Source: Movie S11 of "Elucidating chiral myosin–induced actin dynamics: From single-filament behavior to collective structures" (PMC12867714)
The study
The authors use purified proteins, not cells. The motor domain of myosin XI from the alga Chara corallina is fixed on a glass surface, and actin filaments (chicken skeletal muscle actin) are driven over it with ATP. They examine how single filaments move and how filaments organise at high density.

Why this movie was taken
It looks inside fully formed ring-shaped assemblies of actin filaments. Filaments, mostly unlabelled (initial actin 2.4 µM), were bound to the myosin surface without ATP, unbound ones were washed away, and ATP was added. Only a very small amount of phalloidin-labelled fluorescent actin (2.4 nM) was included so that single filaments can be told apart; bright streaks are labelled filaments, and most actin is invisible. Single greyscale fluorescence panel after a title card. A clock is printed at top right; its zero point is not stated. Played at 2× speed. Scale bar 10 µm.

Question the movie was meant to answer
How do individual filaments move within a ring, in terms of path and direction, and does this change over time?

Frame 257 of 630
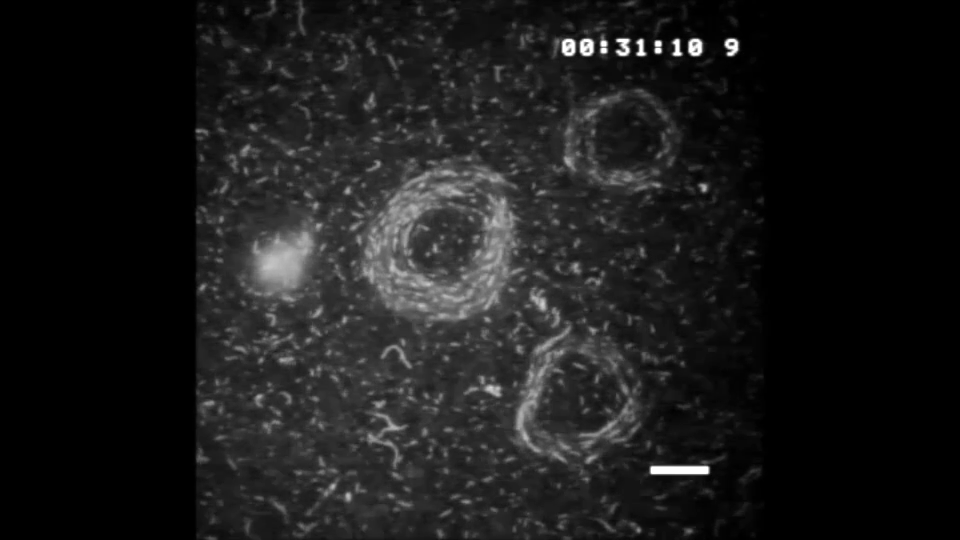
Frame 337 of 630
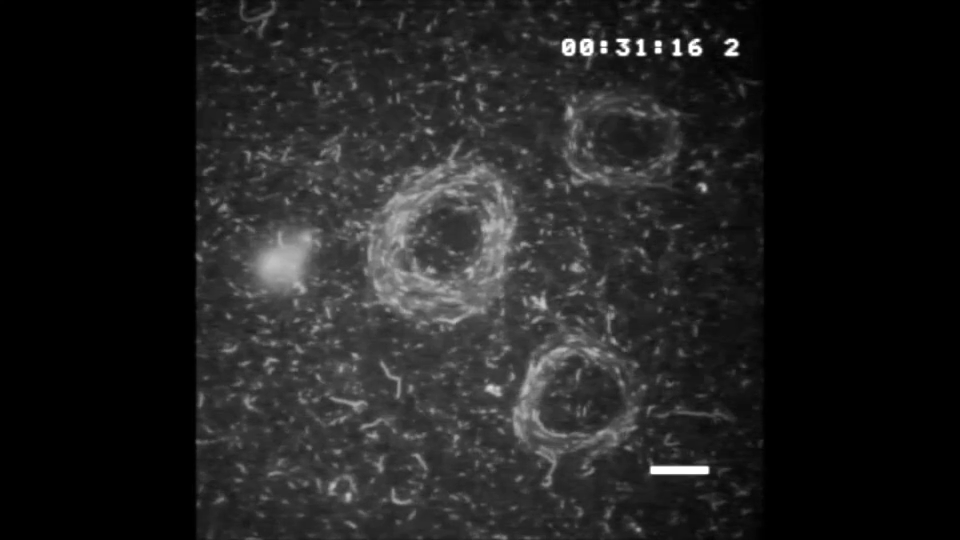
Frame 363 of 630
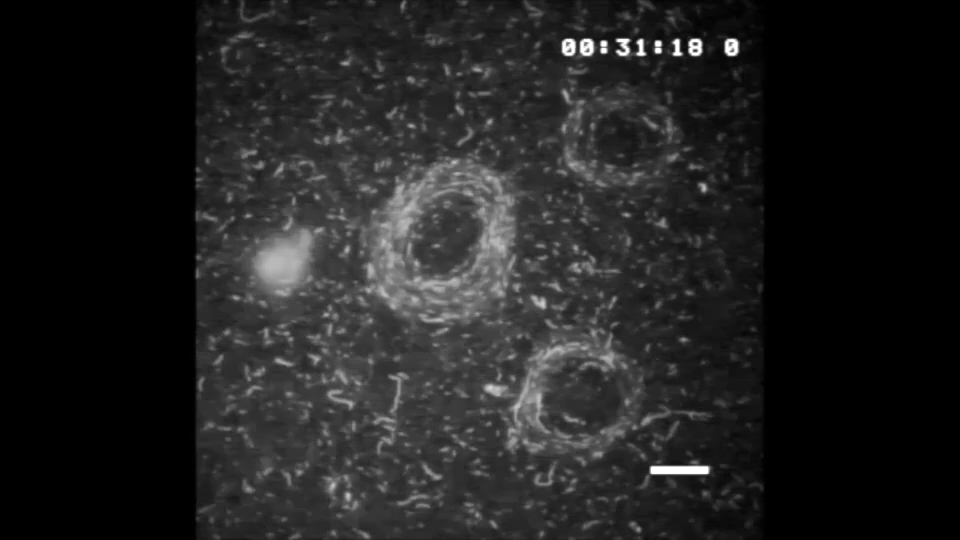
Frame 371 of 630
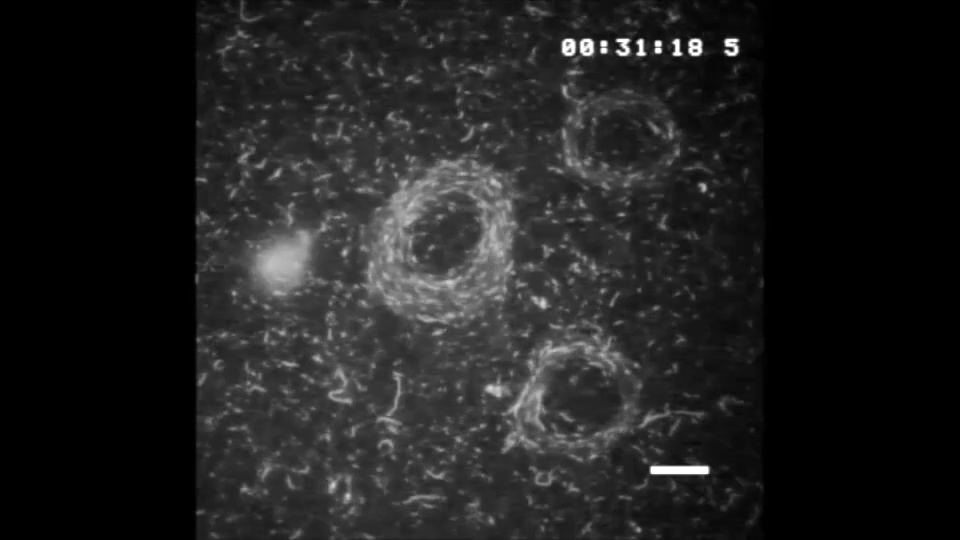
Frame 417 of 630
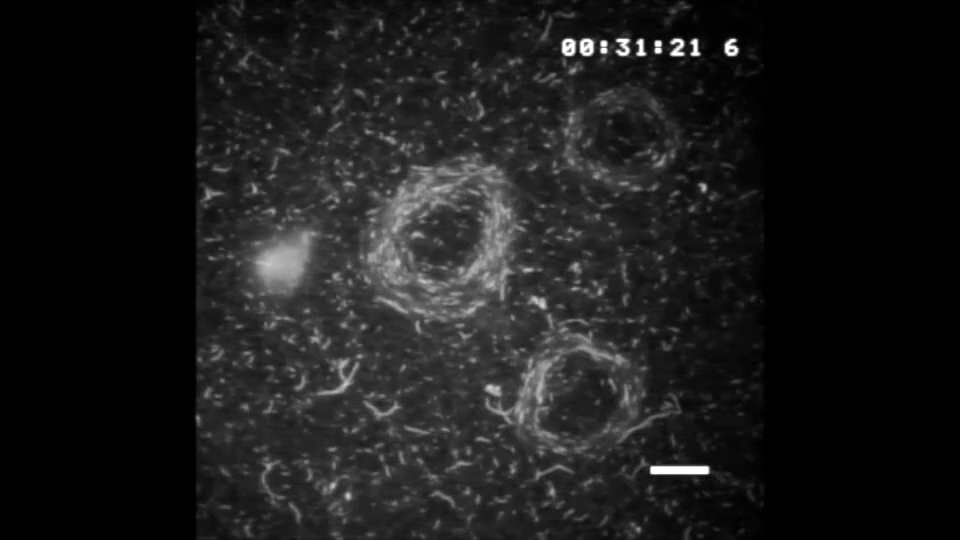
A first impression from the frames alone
The ring edge seems to sort filaments by polarity: opposing ones leave and co-moving ones are kept. Seen: two long filaments sliding counterclockwise along the lower ring's outer wall run off it (frames 257-363 and 371-499). A long recruit meets the same ring and follows its wall clockwise (frames 337-629), and another aligns clockwise on the large ring (frames 579-629). Inference: repeated head-on collisions, plus a clockwise turning bias that steers counterclockwise filaments outward and clockwise ones inward, could purify ring polarity. Cases are few, and one strand also joined the lower ring counterclockwise.

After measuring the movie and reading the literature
Rings keep co-moving filaments; opposing ones mostly leave
Filaments meeting a rotating actin ring in its own direction are usually taken in while opposing ones are usually turned away, as the authors already report; tracking adds only a modest hint, in 7 of 10 rings, that opposing filaments already inside also leave more often, while some stay for over ten seconds.

Chara myosin XI makes gliding actin filaments turn clockwise, and at high density they gather into clockwise rings. The first reader proposed that a ring's edge sorts filaments by direction.

First, what speaks against a strong version. The large ring shows no excess of opposing exits (1 in 138 s near the edge, against 4 in 399 s for co-moving filaments). In the two rings of this movie, fifteen opposing tracks of ten seconds or more did not exit. The main movie alone is not significant (p=0.07), and the ten-ring result vanishes if the edge is drawn 6% further in (p=0.19). No purification over time is shown.

The pictured movements are there, 4 of 4. One long filament slides counterclockwise down the lower ring's wall, peels off and curls clockwise. A second leaves near frames 369-419, but is probably the strand that entered counterclockwise at 249-267, making one visit of about eight seconds. Two others align clockwise, one of them staying on the margin.

I then tracked short filaments of both polarities in ten rings, two here and eight in Movies S12 and S13. Opposing filaments crossed the outer edge 17 times in 543 s spent near it, co-moving ones 12 times in 1119 s. Compared within rings the ratio is 2.8 (p=0.005); the opposing rate was higher in 7 rings, lower in 2, tied in 1, and without the strongest ring p is 0.04. In the main movie opposing tracks drift outward (+0.065 um/s in the inner half, +0.043 in the outer), but S12 repeats this only in its inner half and S13 does not. A clockwise-only surrogate gave one false opposing track.

The mechanism is inferred. A toy simulation gives equal escape without a turning bias and more opposing escape with it, but predicts almost no co-moving exits, unlike the data. Spiral lanes or head-on drag could also contribute; these data cannot separate them.

The central claim is already in the source paper: Fig. 3G-H and Movies S12-S13 report 90% of 30 same-direction arrivals incorporated and 80% of 30 opposing arrivals repelled. Figs. 2 and S8 add nothing on exits. The text describes fixed lanes and, where read, no escape rates for residents. Related direction-dependent recruitment is known in skeletal actomyosin clusters. What is left is a modest, uneven hint that resident opposing filaments leak outward. Longer, sparser movies with whole residence times would test it.

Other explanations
(a) Lane geometry, about 30%: lanes spiralling slightly inward for CW travel would carry CCW filaments outward. The correction removes closed lane shapes, not a true spiral, so drift does not separate this from active turning.
(b) Head-on pushing, about 35% as a contributor: individual contacts are not resolvable because most actin is dark. CCW tracks in the main rings are slightly slower (1.43-1.48 against 1.57-1.65 um/s), compatible with drag or with their position.
(c) Filament length, about 20% as a contributor: the reader's examples are all unusually long; outcome by length was not measured.
(d) Tracking and edge definition, about 30% for the exit ratio: only 29 exits, sensitivity to where the edge is drawn (p=0.19 with the edge 6% inward), and different track fragmentation by polarity. Phantom CCW tracks were 0 and 1, but that surrogate was rigid and had one speed.
(e) Equal escape of both polarities, the stated refuter: disfavoured over ten rings (stratified p=0.005), not rejected in the main movie alone (p=0.07) and not contradicted in the large ring. Exits were treated as independent.

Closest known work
Nearest, opened: PMC12867714, the source itself. Same: direction-dependent incorporation or repulsion at the ring edge, n=30 each. Left over: modest evidence that CCW residents exit more often (CCW rate higher in 7 of 10 rings) and drift outward in the main movie.
PMC5489493, Nat Commun 2017 (opened in passages): skeletal actomyosin clusters recruit most entering filaments, often not short ones at very obtuse angles, and balance recruitment with loss. Differs: no chiral motor, no rings.
PMC10709145, Nat Phys 2023 (opened in passages): curved FtsZ filaments form chiral rotating rings and filament properties including chirality affect polarity sorting. Differs: treadmilling; no edge exit asymmetry in the passages read.
PMC7749307 and PMC9894751: abstracts only. Sciortino and Bausch 2021 (polarity sorting on lipid membranes) is in a reference list, was not found by title search and was not read; it could reduce what is new.

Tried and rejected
Kymograph power ratio as a true CCW fraction: floor too high, trend only. Raw radial drift: replaced by lane-corrected regression. Phantom test without the speed-sign filter: many false CCW tracks; repeated with the reporting filter, 0 and 1. Unstratified pooling of exits: replaced by a ring-stratified test with edge and duration variants. 'CCW filaments always leave': rejected, 15 tracks of 10 s or more without exit. The toy simulation uses point walkers in a fixed ring and tests plausibility only. Not done: outcome by filament length, the top ring, edge-cropped rings, hand-tracked whole residence times.

